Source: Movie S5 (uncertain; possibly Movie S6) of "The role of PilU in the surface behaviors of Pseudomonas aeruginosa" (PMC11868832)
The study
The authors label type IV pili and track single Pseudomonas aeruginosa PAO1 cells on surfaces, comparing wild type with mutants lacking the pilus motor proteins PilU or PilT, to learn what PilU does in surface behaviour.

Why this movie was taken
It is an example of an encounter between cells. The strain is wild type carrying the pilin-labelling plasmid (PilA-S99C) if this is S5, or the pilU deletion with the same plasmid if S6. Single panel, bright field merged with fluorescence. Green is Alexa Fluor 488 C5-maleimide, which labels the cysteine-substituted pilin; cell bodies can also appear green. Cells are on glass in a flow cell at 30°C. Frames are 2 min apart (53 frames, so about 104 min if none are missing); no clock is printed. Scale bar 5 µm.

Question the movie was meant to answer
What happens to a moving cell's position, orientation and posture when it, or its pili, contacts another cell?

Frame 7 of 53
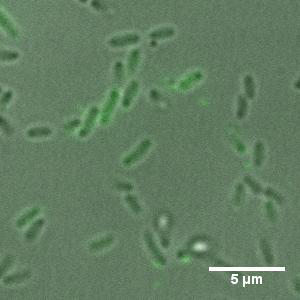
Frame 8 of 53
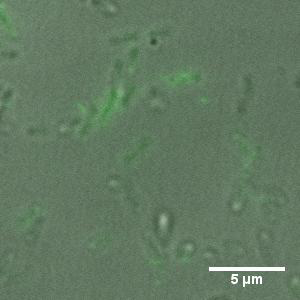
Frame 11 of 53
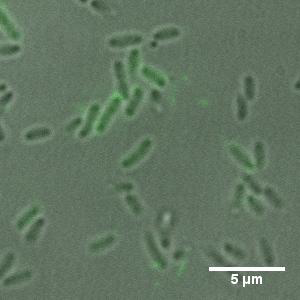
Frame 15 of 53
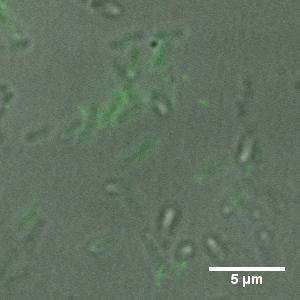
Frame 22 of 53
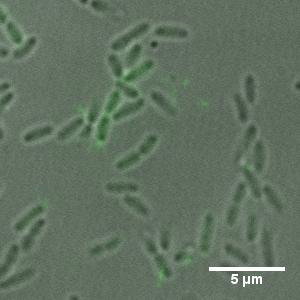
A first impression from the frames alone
Two raised cells vanish and each leaves a short cell at its foot: possible division while tilted, with one daughter departing. Seen: the brighter raised body is present in frame 7 and gone in frame 8. By frame 11 a short dark cell sits at its base. The fainter raised body persists to about frame 20, is gone by frame 21-22, and a short dark cell again remains at its foot. Both losses take no more than about 2-4 min. The notes treat these as separate disappearances with a possible sister left behind. Taken together they suggest one repeated process: the cell grows off the glass, divides, frees the outer daughter and keeps the anchored one as a resident. Established: P. aeruginosa can stand on a pole, and asymmetric division with a departing daughter has been reported. Inference: that these two events are such divisions; no septum is resolved in a tilted body. If true, tilt would be a dispersal posture as well as an outcome of contact.

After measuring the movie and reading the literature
Tilted bacteria lose their raised half, perhaps dividing
In this wild-type Pseudomonas movie, two bacteria held to the glass by one end each lose their raised part within two minutes while the anchored end stays as a shorter cell, which best fits division with one daughter leaving, although no dividing wall is seen and the outcome is already known for this species.

What could not be tested comes first: no septum was resolved in either tilted cell, and I have no departure rate for tilted against flat cells. The idea that tilt is a dispersal posture is therefore untested.

What is seen is clear. Two bacteria in the lower centre stand partly off the glass, each with a dark foot in focus and a bright raised body. In 2 of 2 the raised body vanishes within one 2-min step: from 93 grey levels above background to 20 at frames 7-8, and from 46 to 9 at frames 20-21. Both feet stay in place. They were visible beforehand too, so they did not appear at the loss as the first reader implied.

Division with one daughter leaving is the best reading. In the upper cell, the one I could measure, projected length drops from 3.12 to 1.6-1.7 um, close to half. The remnant remains anchored. The right cell's remnant is about 1.5 um when flatter at frame 30 against roughly 2.4 um before, the latter read from a kymograph. A flat neighbour visibly splits at frames 18-19; its outer daughter rises by frame 27 and is gone at 28. That shows the supposed sequence can happen here, but it also shows that division need not occur off the glass.

Against it: the lengthening before the loss may be tilt change, the dark gap at frame 20 may be a focus effect, growth fits before and after differ (67 and 98 min), and two already separate cells would look much the same.

A similar loss occurs in 1 of 5 other movies (s001, frames 33-34), without a length measurement. Other outcomes are present: a second bright body in s001 is lost with no foot identified, a raised cell in s004 settles flat, one cell of a touching pair in s005 leaves whole, and raised bodies persist in s007 and s008.

The field is the wild-type touch-turn row of Figure 4B, so this is Movie S4. The passages, Figure 4 and supplement text I examined do not mention these losses.

The nearest paper I opened, PMC7042694, already counts P. aeruginosa divisions after which one daughter detaches and links near-vertical posture to detachment. What remains is a small picture of the two together, in two cells. I score it as a new case of a known kind; z-stacks every few seconds with a membrane marker would decide it.

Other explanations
1. Two already separate cells (resident plus raised neighbour or older sister), raised one leaves: about 20% upper, 30% right. For: no membrane marker; dark foot from f3; bodies later seen drifting through (f21, f52). Against: shared axis for 17 frames and near-halving (upper); weaker for the right cell, seen for only 7 frames.
2. Whole cell swings towards vertical, shortening its projection: about 4% upper, 9% right. For: a small bright tip remains near each foot and brightens in f23 for the right cell (59), so remnants are still tilted. Against: remnants are only about 1.5 um when flatter at f30.
3. Focus or display artefact: under 1%. Loss holds in both focus states and neighbours are unaffected.
4. Lysis of the raised half: under 3%. No ghost seen, but sampling is coarse.
5. Whole-cell detachment with replacement: rejected, foot present before and after at the same pixels.
6. Flow plucking: concerns the cause of leaving; untested.

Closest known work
NEAREST, opened: PMC7042694 (Lee et al. 2020 mBio; passages). Tracks P. aeruginosa families; 'one-legged' division nodes are divisions after which one daughter detaches (143 detachment versus 289 division events in PAO1); near-vertical posture is said to correlate with detachment and to be common before it. Same: species, strain, one daughter leaving, raised posture before leaving. Left as new: an image sequence in which the retained part is the anchored foot of a tilted cell and the lost part its raised half; the passages read do not show this, but I did not read the whole paper.
Opened: PMC9075953 (eLife 2022; passages). Daughter fate and c-di-GMP after division; cites asymmetric division on surfaces giving a spreader (Laventie et al. 2019, not opened). No tilted division in the passages read.
Abstract only: PMC5856753 (polar adhesion drives daughter rearrangement), PMC3861689 (c-di-GMP heterogeneity at division), PMC6615863 (heterogeneous surface sensing). A final search added nothing closer.

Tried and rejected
Results that went against the reading, or failed:
- Automatic raised-cell tracking also tracked halos of flat cells and its printout was cut off; no event rate.
- Septum profile along the upper cell: not decisive.
- Bright-body length varies 0.6-1.1 um with focus, so not used for growth; edge values in sharp frames after f21 follow 1-2 grey-level background peaks and were discarded.
- s001: another bright body near (170,32) is lost between f30 and f31; no foot was identified for it, so it may be a whole departure or a move.
- s004 f25-39: a raised cell settles flat with no part visibly lost. Another raised cell, present from f1, lies flat by f28 and then shows as a pair in line.
- s005 f120-130: a tilted cell lies flat by f122; both cells seen at f126, only one at f130, so one left whole without a division seen.
- s007 f315-440: a raised body at the cluster edge in sampled frames over about 62 min, identity not certain.
- s008 f300-440: a raised body stays in the inspected crop.
- The debris-spot drift check jumped to a neighbouring cell in 3 frames.

